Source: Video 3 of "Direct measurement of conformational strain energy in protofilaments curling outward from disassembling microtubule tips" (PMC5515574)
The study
The authors grow single microtubules in vitro from purified recombinant yeast tubulin, starting from seeds anchored to a coverslip. They attach plastic microbeads to them through a flexible antibody tether on the tail of β-tubulin, and use a feedback-controlled laser trap to measure forces and small movements.

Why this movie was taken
It is an example of the 'plucking' force assay, in which a bead linked to the growing plus end of one microtubule is pulled with steadily increasing tension (0.25 pN per second). The caption does not say whether the tubulin is wild-type or the β-tubulin mutant T238V. Imaging is video-enhanced DIC, without fluorescence; the microtubule is a faint line. The same movie is shown twice: plain at left, annotated at right, with red circles for the plus end and yellow circles for the coverslip-anchored portion; earlier marks stay on screen. The stage can move under feedback, so objects fixed to the coverslip may shift. Printed clock 0.03 to 7.62 s, about 0.03 s per frame; scale bar 3 µm.

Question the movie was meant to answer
How do the bead and the microtubule end respond to increasing tension, and when?

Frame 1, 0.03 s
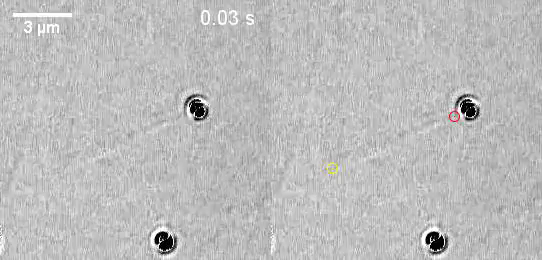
The system is a single dynamic microtubule, built from purified yeast αβ-tubulin and extending from a seed fixed to the coverslip. Dimers stack head to tail into protofilaments, which bond side by side into a tube. In microtubules generally, GTP-tubulin adds at the plus end and hydrolyses its GTP after incorporation. The GDP lattice is left strained, held straight by its neighbours and a stabilizing end cap; when the cap is lost, protofilaments curl outward and the polymer shortens.

Here an antibody tether joins the β-tubulin tail to a trapped bead, so rising tension loads a chain in series: bead, tether, tip tubulins, lattice and anchored seed. The assay asks how that chain responds and, if it fails, at what load. At 0.25 pN per second, tension should rise by about 1.9 pN over this movie.

For now the chain appears intact. A faint, nearly straight filament runs roughly 7 µm from the marked anchored portion to the plus end, which the authors mark beside the upper bead. That geometry fits a bead held at the tip, although DIC cannot resolve the tether or protofilaments. The lower bead has no visible filament and is probably stuck to the coverslip, which would make it a useful reference for stage motion.

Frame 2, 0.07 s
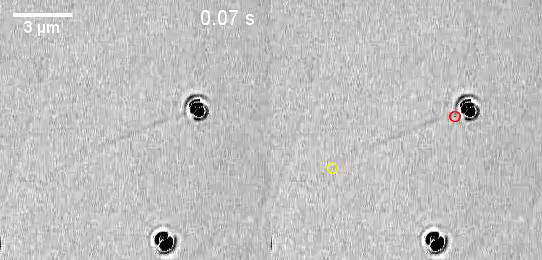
The microtubule and its bead linkage hold through this interval: the bead stays beside the marked plus end, and neither visibly shifts relative to the lower bead. About 0.03 s of ramp adds only about 0.01 pN, which should stretch the stiff tubulin lattice by far less than a nanometre. Any assembly or disassembly of the tip in this time would probably also be too small for DIC to show.

The filament now reads as a more continuous, nearly straight line ending near the bead, which supports an intact polymer; its better contrast is image noise and compression easing, not growth. Straightness alone does not prove tension, because microtubules are known to be stiff enough to look straight over a few micrometres without load. Only about 4 µm is clear in this single exposure, and the stretch near the anchor is too faint to resolve.

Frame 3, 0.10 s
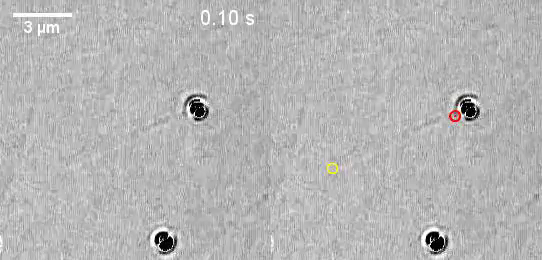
The microtubule and its bead linkage show no visible response in this interval. The bead stays beside the marked plus end, and its spacing from the lower bead is unchanged, so neither slippage of the tether nor a jump in the stage feedback is apparent. The ramp adds less than 0.01 pN here, though the absolute tension cannot be read from the image because any starting preload is not given.

The polymer is now clear only in the stretch nearest the bead, but the fading farther back is almost certainly lost DIC contrast rather than lost tubulin. Disassembly normally proceeds from an end, and even wild-type yeast microtubules, which shrink at about 1.6 µm/s in vitro (PMC4728127), would lose only about 50 nm in 0.03 s. A mid-lattice break is not excluded by this frame alone, but the segment near the bead keeps its line and angle, which gives no sign of one.

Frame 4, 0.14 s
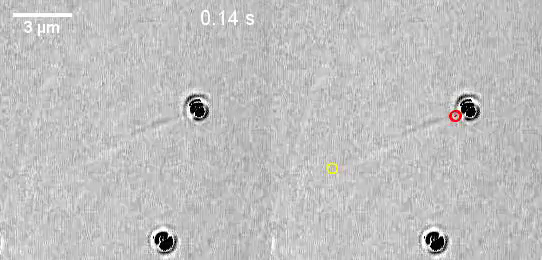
The microtubule is still continuous and still linked to its bead, with no visible mechanical response to the ramp, which has added only about 0.03 pN since the first frame. The bead keeps its place beside the plus end and its spacing from the lower bead.

The polymer can now be followed for roughly 5.5 µm, from the bead to within about 1 µm of the marked anchored portion. This argues against a mid-lattice break: a severed microtubule would not regrow microns of lattice in 0.03 s, so the earlier fading was lost contrast. The line runs dark near the bead and paler toward the anchor, probably because the filament sits at a different height relative to focus along its length, rising from the coverslip to the bead. Its last stretch is weak in this exposure alone, but the first four exposures taken together show the line reaching the marked anchor, which supports attachment there.

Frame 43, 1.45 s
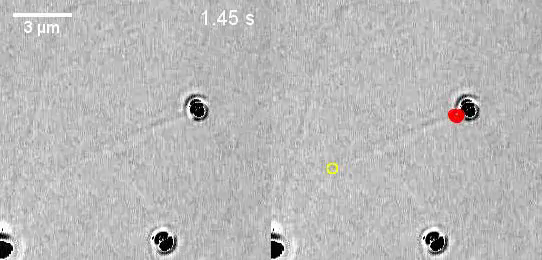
The microtubule and its bead linkage are still holding after about 1.3 s more of the ramp, which should have added roughly 0.33 pN. The filament runs straight and unbroken from anchor to bead over the interval as a whole, at an unchanged angle. The plus-end marks overlap within a few hundred nanometres, without a clear trend; that scatter probably combines marking error with small tip fluctuations.

This load should stretch the lattice by well under a nanometre, but a bead in a typical soft trap should be drawn several nanometres or more toward the anchor. Neither the bead nor the lower bead has shifted by more than about 5 nm, so the rise in tension cannot be confirmed from the image. The tip also shows no loss: wild-type yeast microtubules shrink at about 1.6 µm/s in vitro (PMC4728127), which would have opened a gap of about 2 µm.

A third bead has drifted in while the other two stay put, so it is probably diffusing freely, which rules out a shared stage movement as its cause.

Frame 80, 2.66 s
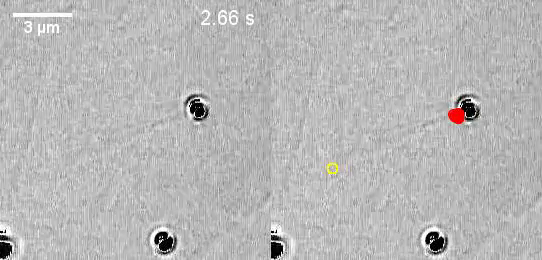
The microtubule and its bead linkage are still holding at a nominal 0.66 pN above the starting load, roughly 0.3 pN more than in the last note. New plus-end marks fall within the existing cluster. Only the few microns nearest the bead are clear in any one exposure, but over the interval as a whole the filament remains a straight line from anchor to bead, so its fluctuating visible length is not tubulin gain or loss.

The trap would hold the bead even if the tether let go, so staying in view proves little. A loaded bead should, however, spring toward the trap centre when freed, and the feedback would then move the stage in search of lost tension. The bead has stayed within a few nanometres of its place, and the lower bead has drifted by no more than about 10 nm, so neither response has happened. A rapidly shortening tip would likewise have left the bead or forced a compensating stage movement; any loss so far is below what DIC can resolve.

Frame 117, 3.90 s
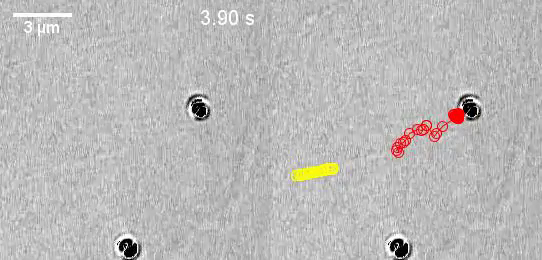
The linkage between the microtubule and its bead has failed. At about 2.90 s the bead springs roughly 95 nm away from the anchor within two frames, then stays put, as expected when the microtubule stops pulling it from the trap centre. Nominal added tension was about 0.72 pN. The lower bead and the anchor marks start moving together almost at once, travel about 1.85 µm away from the trapped bead at roughly 2 µm/s, and stop near 3.8 s, consistent with feedback moving the stage to recover lost tension.

The microtubule outlasts the release. Its line dims and seems to end nearer the anchor for a few tenths of a second, but reaches about 6.3 µm again by 3.4–3.5 s, against 6.7 µm under tension. Regrowth that fast is implausible, so the freed end was probably tilting out of focus. Only then does it shorten steadily, to about 5.2 µm at 3.90 s, while swinging by several degrees. Fast disassembly therefore becomes visible about half a second after release, with smaller losses beforehand not excluded. Whether the antibody tether or tip tubulin bonds gave way is unresolved.

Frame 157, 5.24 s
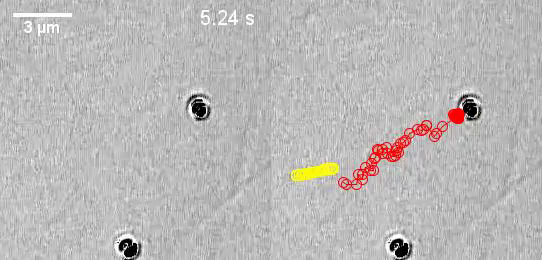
The freed microtubule has probably lost most of its remaining length by disassembling from the plus end. The marked tip retreats from about 5.2 µm at 3.90 s to 2.4 µm from the anchor by about 5.04 s, and a faint line links anchor to tip for much of that time. Both beads held still, so the stage did not cause this. The short polymer also pivots or bends: its direction swings back and forth by several degrees before ending about 20° further to the same side, as thermal motion about a compliant attachment might produce.

The retreat runs at roughly 2.5 µm/s by the clock. That is only moderately faster than wild-type yeast shrinking in vitro, about 1.6 µm/s (PMC4728127), with tilt perhaps adding some apparent loss. Microtubules of T238V tubulin disassemble about sevenfold more slowly than wild-type (PMC9799970), so this polymer is probably wild-type. A likely cause is that the stabilizing cap was lost, exposing GDP-tubulin that peels outward, though no curling protofilaments are resolved.

No new tip mark appears in the last 0.2 s, so the end was perhaps no longer traceable; complete loss down to the seed is not shown.

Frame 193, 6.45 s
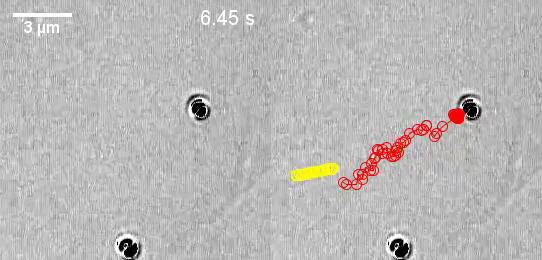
The system has changed little in this interval: the bead stays in the trap, the lower bead has not moved, and no filament reaches from the anchored portion toward the bead. The ramp can no longer load the microtubule because the link is gone. The stage has also stayed still since its earlier movement, so the feedback has probably reached its travel limit or been stopped.

The authors add no tip marks over this whole interval, but a faint short line, roughly 1 to 1.5 µm long, persists at the anchor when the interval is taken as a whole. It is probably a surviving stub or the stable seed, which suggests that fast shortening slowed or stopped there. Regrowth cannot be judged: at typical rates in vitro, a tip would add only tens of nanometres in 1.2 s.

The faint oblique line below the trapped bead still shows. It was present before the bead came free and moved with the coverslip during the stage movement, so it is a separate structure held to the coverslip, most likely another microtubule, and not a detached fragment.

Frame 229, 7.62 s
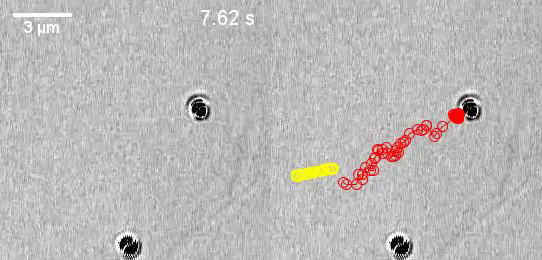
The freed microtubule shows no recovery: no filament reappears between the anchor and the trapped bead, no new tip marks are added, and the bead does not recapture an end. Regrowth would be hard to detect anyway, since about 1.2 s normally adds only tens of nanometres. The short stub at the anchor is still faintly traceable early in this interval and becomes marginal toward the end, so its final fate is uncertain.

At the very end, the lower bead shifts by roughly 0.1 µm and its edges split between video fields, as for something moving during the exposure, while the trapped bead does not. The stage is probably starting to move again, by feedback or by the operator.

The separate oblique filament keeps its place on the coverslip.

Overall, the linkage held until about 2.90 s, nominally 0.72 pN into the ramp, when the bead sprang about 95 nm away from the anchor. The microtubule end then stayed near its full length for about half a second before shortening at roughly 2.5 µm/s. Which bond failed remains unresolved.

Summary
This microtubule is a tube of yeast αβ-tubulin, anchored at its seed and linked by an antibody tether near its plus end to a trapped bead. Tension passes in series through tether, tip, lattice and anchor. From 0.03 to about 2.87 s the chain held: the filament stayed straight and continuous over about 6.7 µm, and the bead stayed within a few nanometres of its place.

At about 2.90 s the link failed. The bead sprang roughly 95 nm away from the anchor within two frames, and feedback then drove the stage about 1.85 µm the other way until about 3.8 s.

The microtubule first survived, still about 6.3 µm long at 3.4–3.5 s. It then shortened steadily to 5.2 µm at 3.90 s and 2.4 µm by about 5.04 s, probably by disassembly from the plus end after loss of its stabilizing cap. A stub or seed of roughly 1 to 1.5 µm probably remained for a time. No recovery was visible by 7.62 s.

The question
Largely answered for timing. The bead and microtubule end showed no clear response until release at about 2.90 s, nominally 0.72 pN into the ramp if it began with the movie. The lower bead shifted by perhaps 5–10 nm near 2.7 s, close to the limit of detection, so slight yielding just before release is possible.

Absolute load is not given. The bead's rebound shows it was held about 95 nm from its free position. In the authors' two wave-assay movies, beads released from about 1 and 4 pN rebounded by about 50 and 60 nm, so the load here was probably a few piconewtons, mostly preload, if the traps were similarly stiff. The bead's steady position before release leaves the ramp itself unconfirmed by the image.

The movie does not show whether the tether or tip tubulin failed.

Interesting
1. Visible rapid shortening began about half a second after release. This argues against a rapidly disassembling end having carried past the bead and freed it, and suits failure of the tether or of a few tip dimers, with the cap lost then or soon after. Loss of less than a few hundred nanometres before release is not excluded, and one event cannot show that pulling caused the catastrophe. Repeat at several loading rates, with a slowly hydrolysed GTP analogue, and look for tubulin left on released beads.

2. The end retreated at roughly 2.5 µm/s, somewhat above the 1.6 µm/s reported for wild-type yeast tubulin (PMC4728127) and the similar speed in the authors' first wave-assay movie. T238V microtubules disassemble about sevenfold more slowly (PMC9799970), so this one is probably wild-type. Tilt could exaggerate the speed. Test by comparing both tubulins in the same assay.

3. The anchor-to-tip direction swung by about 30° overall, but with reversals of several degrees. The anchor may act as a compliant hinge with thermal pivoting, or the filament may bend; marking error contributes. I am moderately sure of the swing, unsure of its cause. Test by tracking the whole filament with stiffer or multiple seed attachments.

